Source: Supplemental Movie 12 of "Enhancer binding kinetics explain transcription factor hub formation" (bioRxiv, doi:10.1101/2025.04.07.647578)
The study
The authors use lattice light-sheet microscopy of living Drosophila embryos to follow local accumulations ("hubs") of transcription factors in nuclei and at reporter genes being transcribed, and ask how enhancer sequence relates to them.

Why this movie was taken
It compares two reporters driven by the snail distal enhancer: snaDE (left, light orange label) and snaDE+1zld (right, dark orange label), which has one extra binding site for the transcription factor Zelda. Each panel is a 3D rendering of one nucleus on the ventral side of an embryo in nuclear cycle 14. Gray is endogenously tagged mNeonGreen-Zelda. The coloured circle marks the reporter's MS2 transcription spot, located with MCP-mCherry, which is not itself displayed. Signal outside the nucleus was set to zero; contrast limits are the same in both panels. Volumes were taken roughly 10 s apart; the printed clock runs from 1.60 to 34.07 min. Scale bars 2 µm.

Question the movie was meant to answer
How is Zelda distributed in the nucleus and at the marked spot over time, and does this differ between the two reporters?

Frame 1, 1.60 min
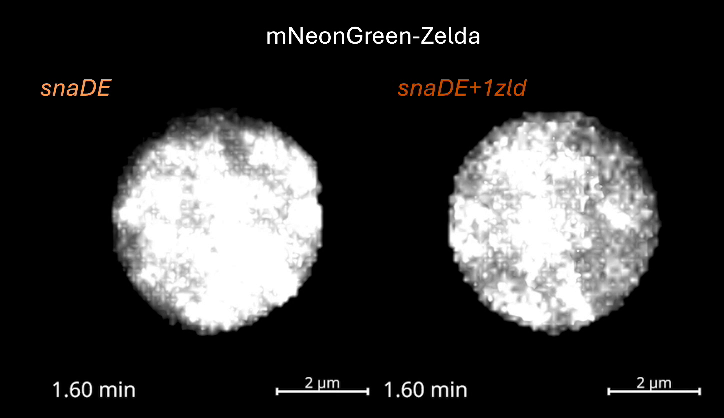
Zelda, the pioneer factor that helps switch on the zygotic genome, already fills both of these ventral nuclei. In other work, Zelda binds CAGGTAG-like motifs, loosens nucleosomes and so helps patterning factors reach enhancers. Its binding lasts only seconds, yet it gathers in local hubs (PMC6281682, PMC6307861). The snail distal enhancer is read in ventral cells, where Dorsal and Twist activate it. Here it drives an MS2 reporter, whose nascent RNA stem-loops recruit MCP and so mark the gene while it is being transcribed. Adding one Zelda site asks whether enhancer sequence changes how often, or how strongly, Zelda accumulates at that gene.

At 1.60 min neither nucleus carries a circle, so no active reporter is marked yet. Both nuclei are compact and round, about 4.7 µm across, as expected of nuclei that have recently re-formed after mitosis 13. They have probably just reloaded Zelda from the cytoplasm, because Zelda leaves mitotic chromosomes (PMC6281682). Zelda is uneven, with dense patches between dimmer areas, especially in the snaDE+1zld nucleus. The snaDE nucleus is brighter, but much of it exceeds the display range, which hides individual hubs. This difference precedes any marked transcription and compares single nuclei, probably from different embryos, so it cannot be attributed to the extra site.

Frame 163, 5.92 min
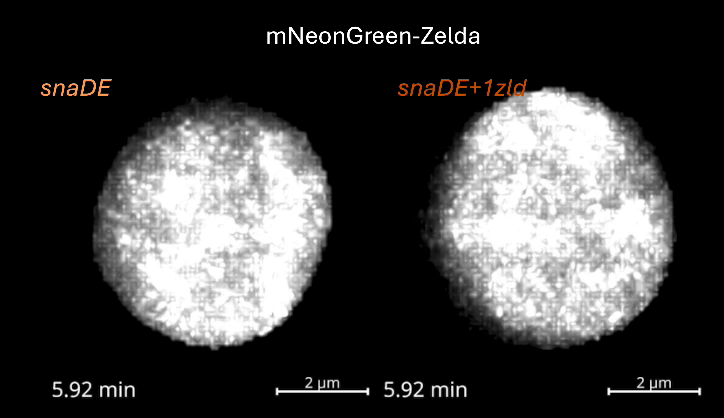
Both nuclei are swelling as they rebuild after mitosis, while Zelda loads onto their chromatin and then starts to thin out. The snaDE nucleus widens from about 4.7 to 5.4 µm, mostly by 3 min, then levels off. The snaDE+1zld nucleus grows more gradually, to about 5.6 µm by 5 min. Import of protein and water, together with chromatin decondensation, probably drives this growth.

Zelda fills in the dimmer areas of the snaDE+1zld nucleus by about 2.6–2.9 min. Because that nucleus brightens while enlarging, it is probably still importing Zelda. The densest Zelda then recedes: the share of each nucleus above the display range falls to about 30% by 6 min, from about 60% at 1.60 min in snaDE and near 3 min in snaDE+1zld. Dilution into the larger volume explains part of this, and photobleaching may add to it.

The finest grain is new in every volume, 10 s apart, which could be fast exchange of Zelda or camera noise. Broader dense regions last longer: in snaDE much of their layout survives for two minutes, while in the filling snaDE+1zld nucleus it drifts more. The early brightness advantage of snaDE has reversed by 3 min, so it more likely reflected reloading stage than enhancer sequence. Neither reporter is marked yet.

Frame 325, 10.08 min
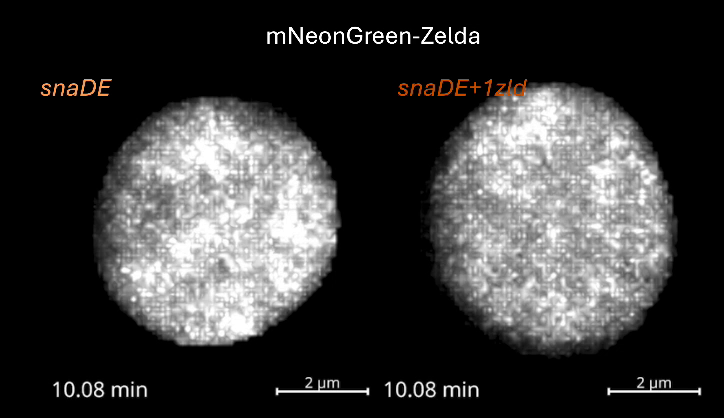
Zelda signal keeps falling across both nuclei, while its broad dense regions dim without losing their arrangement. The share of each nucleus above the display range drops from about 30% at 6 min to under 10% by 10 min. The decline goes further in the snaDE+1zld nucleus, where most of the interior is mid-level by 10.08 min, while snaDE keeps more dense patches. Growth has nearly stopped, at about 5.4 µm for snaDE and 5.7 µm for snaDE+1zld, so dilution alone is unlikely to explain the loss. Photobleaching is a likely contributor, because in other work nuclear Zelda rises after mitosis and then levels off during cycle 14 (PMC12268169). Export or turnover may add to it, and this movie cannot separate them.

Broad dense and dim regions, around a micrometre in size, stay recognisable for two minutes or more in both nuclei, with only the finest grain replaced every 10 s. That suggests short-lived Zelda contacts being renewed within slower chromatin domains. The finer texture partly reflects less signal exceeding the display range.

Neither reporter has a marked transcription spot yet. One added Zelda site could hardly lower Zelda across a whole nucleus, so the brightness difference probably reflects variation between nuclei.

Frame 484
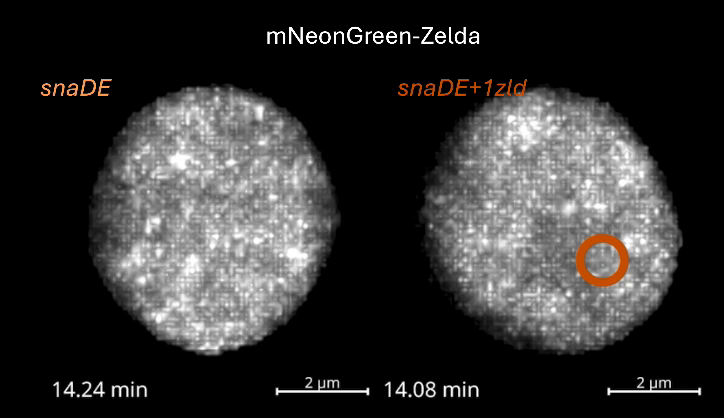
The snaDE+1zld reporter has now begun detectable transcription: its MS2 spot is absent at 12.48 min, marked at 12.64 min and stays marked through 14.08 min, while snaDE is still unmarked. Initiation must be somewhat earlier, because polymerases have to carry enough MS2 loops for MCP to be detected. In other work on a snail shadow-enhancer reporter, adding one CAGGTAG site moved the time at which half the nuclei are active from about 18 to 13 min of cycle 14 (PMC6281682). This onset fits, but one nucleus cannot establish it.

The active gene lies between the nuclear centre and edge, and its mark shifts about 0.3 µm every 10 s, through chromatin motion and localization error. Zelda at the mark is slightly below the nuclear average. A dense Zelda patch does lie about 1 µm away, toward the nuclear edge. It is visible from about 11.7 min, is bright at onset and recurs at 13.6 min. Other labelled factors' hubs act over shorter distances, so this is probably neighbouring chromatin rather than the reporter's own hub. A brief or weak hub could still be hidden by Zelda above or below the gene.

Zelda continues to dim in both nuclei, a little faster in snaDE, which narrows the earlier brightness difference.

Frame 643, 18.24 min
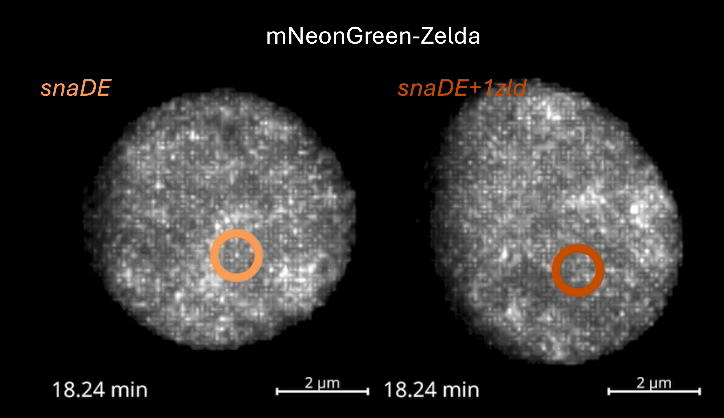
The snaDE reporter has now begun detectable transcription too: its MS2 spot is absent at 16.80 min and marked at 16.96 min, 4.3 min after snaDE+1zld, which stays marked throughout. That order fits an extra Zelda site helping open the enhancer sooner. The authors' companion movie with Dorsal labelled shows the same order, but much earlier onsets, about 3 and 9 min. Onset therefore varies widely between experiments, and single nuclei cannot give the size of the effect.

Zelda does not build a lasting hub at either gene; before onset the snaDE gene's position is unknown. Zelda at the snaDE mark averages about 14% above the nuclear mean, but hardly above its immediate surroundings. It is briefly enriched at 17.76–17.92 min, then ordinary again by 18.24 min. A compact patch also stands about 1 µm from the gene at 17.12 min and is gone 10 s later. The snaDE+1zld site shows similar enrichments of 10–30 s, near 16.8–17.1 and 18.1 min. Such visits are no stronger than accumulations elsewhere.

The snaDE mark shifts about 0.65 µm within 40 s. The Zelda pattern does not turn with it, so in-plane nuclear rotation is unlikely; chromatin motion, tilt or localization error remain. Zelda dims further in snaDE, so the nuclei now look similar. The snaDE+1zld nucleus is slightly oval, perhaps reflecting crowding or tilt during cellularization.

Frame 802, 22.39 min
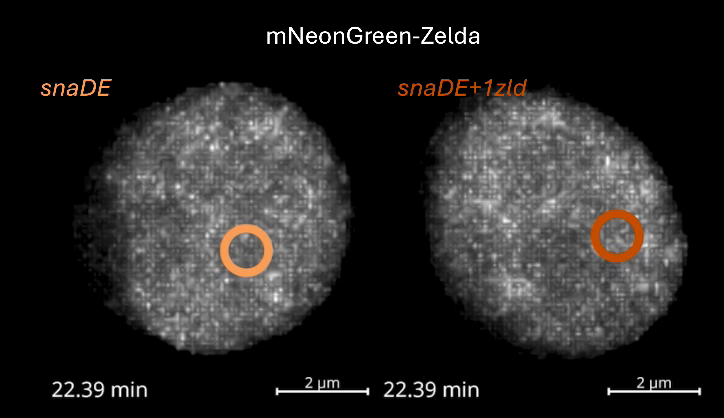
Both reporters stay active, with their MS2 spots marked at every time point, while Zelda around them keeps rearranging and slowly dimming. Neither gene gains a lasting hub. Zelda at the snaDE site is about 13% above the nuclear mean and about 3% above its immediate surroundings, rising briefly for about 30 s from 19.2 min. The snaDE+1zld site lies about 5% below the nuclear mean. Places at the same distance from the nuclear centre differ this much by chance, so neither is distinctive. This does not rule out Zelda driving these genes: nascent RNA lingers while polymerases finish the reporter, probably for minutes, so MS2 can outlast the brief Zelda contacts that promoted initiation.

Zelda can still concentrate strongly away from the genes, for different lengths of time. In snaDE, a compact accumulation about 1.7 µm from the gene is seen at 19.5–19.7 min and gone by 19.84 min. In snaDE+1zld, one about 2 µm from the gene can be followed for nearly 2 min, from 20.5 min.

The snaDE+1zld gene's mark moves about 0.9 µm toward the nuclear edge between 20.32 and 20.79–20.95 min, then stays on that side. The broad Zelda pattern keeps its orientation meanwhile, so the whole nucleus probably did not turn in plane; chromatin motion, tilt or localization error are likelier.

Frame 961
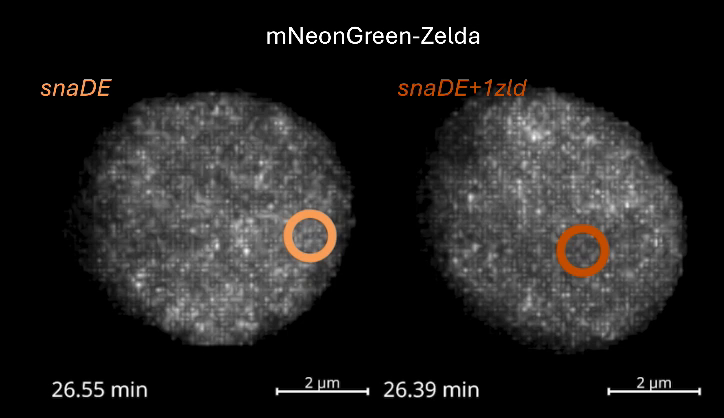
Both reporters stay marked as transcribing, while Zelda around them continues to fluctuate and dim slightly. At the snaDE+1zld gene, a bright compact Zelda accumulation fills part of the mark at 22.71 min, about a quarter above the nuclear mean and a third above its surroundings. The site is enriched again at 23.03 min and otherwise ordinary. The snaDE gene shows similar brief enrichments, at 23.67, 24.3–24.5 and 26.1–26.2 min, and is dim between them. Each lasts about 10–20 s, so these are either short visits by hubs or bright signal passing above or below the gene. The extra Zelda site still gives no visibly larger or longer-lasting hub here.

Not every accumulation is fleeting. Near one end of the snaDE+1zld nucleus, almost 3 µm from the gene, a dense region is present for most of this interval and strongest near 25.6–26 min. It may be a chromatin domain where many Zelda contacts keep being replaced.

The snaDE gene's mark moves about 1.3 µm toward the nuclear edge after 25.11 min, partly overhanging it at 26.39 min, while the snaDE+1zld mark returns about 0.9 µm inward from 24.31 to 25.75 min. In-plane rotation cannot change distance from the centre, so tilt, chromatin motion or localization error must contribute. MS2 marking continues at both positions.

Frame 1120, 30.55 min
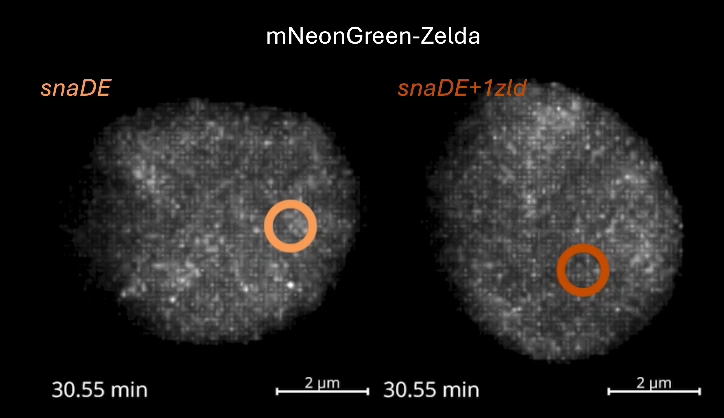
Both reporters stay marked as transcribing, and Zelda still builds no lasting hub at either. At the snaDE gene, Zelda is low at 27.19 min and about 30% above the nuclear mean at 29.11 min, with a brighter patch just outside the mark. A stronger rise at 30.07–30.23 min may not be at the gene: from 29.6 to 30.23 min the mark moves in straight, equal steps, as if its position had been filled in. The snaDE+1zld site is briefly just as rich, 25–30% above the nuclear mean at 28.31 and 29.11 min, and ordinary otherwise. These could be hub visits or neighbouring chromatin passing by.

Elsewhere in snaDE, a compact accumulation about 2 µm from the gene appears at 29.11 min only. By contrast, the dense region at one end of the snaDE+1zld nucleus persists through 30.55 min, strengthening the idea of a longer-lived chromatin domain.

The snaDE mark jumps about 1 µm inward between 26.55 and 26.71 min and 1.3 µm outward between 30.23 and 30.39 min. Jumps that large within 10 s, without matching turns of the Zelda pattern, are probably localization errors rather than gene movement, so weak MS2 signal is possible. The snaDE+1zld mark moves about 1 µm gradually between 29.11 and 29.91 min as its nuclear outline narrows, which could involve tilt.

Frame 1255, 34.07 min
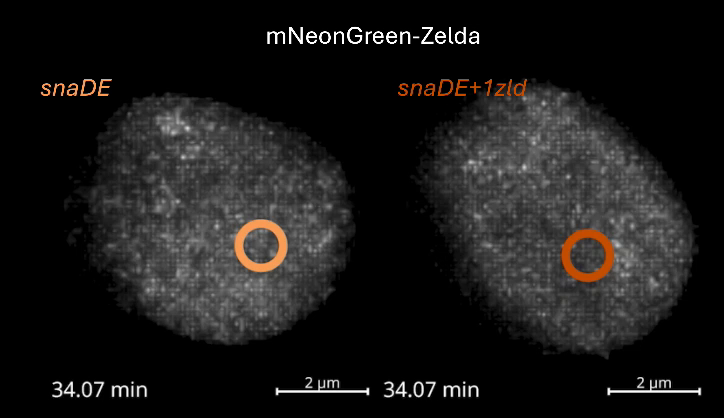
Both reporters are still marked as transcribing at the end of the recording, and neither gene has gained a lasting Zelda hub. Zelda inside the snaDE mark is near the nuclear mean for most of this interval. It rises about 40% above it at 33.59 min, when the mark lies close to the nuclear edge, and is lower again 10 s later, when a compact patch stands about 1 µm away. The snaDE+1zld site stays mid-level to dim, although brighter Zelda lies just outside it at 33.11 and 34.07 min.

Elsewhere in snaDE, a compact accumulation about 1.2 µm from the gene is present at 32.31 min but not 10 s before or after. Dense regions far from the gene recur in both nuclei, including the one at the end of snaDE+1zld, which dims slightly but is still visible near 33.6 min. Brief accumulations and slower domains therefore coexist to the end.

The snaDE mark leaps 1.7 µm outward and 1.9 µm back between 30.71 and 31.03 min while the nucleus barely changes, probably a localization error. It also travels 1.6 µm toward the edge from 32.79 to 33.59 min, then returns; its outline changes, so deformation or tilt may contribute.

The extra site may act through brief or frequent contacts rather than a large stable hub; testing this requires averaging many nuclei.

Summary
Zelda is a pioneer factor that, in other work, opens chromatin through brief DNA contacts and local hubs, helping activators such as Dorsal and Twist use the snail enhancer. Here Zelda is dense in both compact nuclei at 1.60 min. The nuclei swell from about 4.7 to 5.4–5.7 µm, mostly by 5 min. Zelda signal falls from the start in snaDE and from about 3 min in snaDE+1zld, and continues to fall to 34.07 min. In other work nuclear Zelda levels off during cycle 14 (PMC12268169), so photobleaching probably contributes, with or without real loss.

The snaDE+1zld reporter is first marked as transcribing at 12.64 min and snaDE at 16.96 min. Both then stay marked to the end, although some late snaDE positions are doubtful: the mark sometimes jumps 1–2 µm within 10 s or moves in straight, equal steps. Stronger Zelda accumulations form away from the genes. The marks also drift by about 1 µm over a minute without the Zelda pattern turning, so in-plane nuclear rotation explains little of it.

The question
The movie answers this partly. Zelda distribution is clear: the finest grain is new in every volume, 10 s apart, but broad dense and dim regions around a micrometre in size keep much of their layout for two minutes or more. At the marked genes, neither reporter shows a large, lasting hub. Averaged over all marked time points, Zelda at snaDE is about 10% above the nuclear mean and 3% above its immediate surroundings; at snaDE+1zld it is equal to or slightly below both. Other places at the same distance from the nuclear centre vary as much, so this is not a demonstrated difference. Both sites show brief enrichments lasting 10–30 s, for example snaDE+1zld at 22.71 min and snaDE at 17.76–17.92 and 29.11 min. An earlier study likewise found Zelda hubs contacting an active hunchback reporter only briefly, with no average enrichment there (PMC6307861). Small differences remain untested, because there is one nucleus each, the rendering overlays depths, and sites are unmarked before detectable transcription.

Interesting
1. snaDE+1zld is marked 4.3 min earlier, without a larger hub. In other work one added Zelda site moved half-activation of a snail reporter from about 18 to 13 min (PMC6281682), and the companion Dorsal movie shows the same order, about 3 versus 9 min. The extra site might make brief Zelda contacts more frequent or more productive. Confidence is moderate for the order, low for the mechanism. Compare onset times across many nuclei, and label the locus independently of transcription to measure Zelda before onset.

2. Zelda signal more than halves after nuclear growth has nearly stopped, so dilution alone is unlikely. The signal drop is certain; its biological origin is not. Vary light exposure, or begin imaging embryos at different times in cycle 14.

3. Away from the genes, some compact accumulations last about 30 s or less (snaDE, 19.5–19.7 and 32.31 min), one lasts nearly 2 min (snaDE+1zld, from 20.5 min), and a dense region at one end of snaDE+1zld recurs over many minutes to the end. This could mean unstable hubs alongside slower chromatin domains. Confidence is moderate for differing lifetimes, low for the cause. Track them in 3D with a chromatin marker, and repeat with DNA-binding-deficient Zelda.

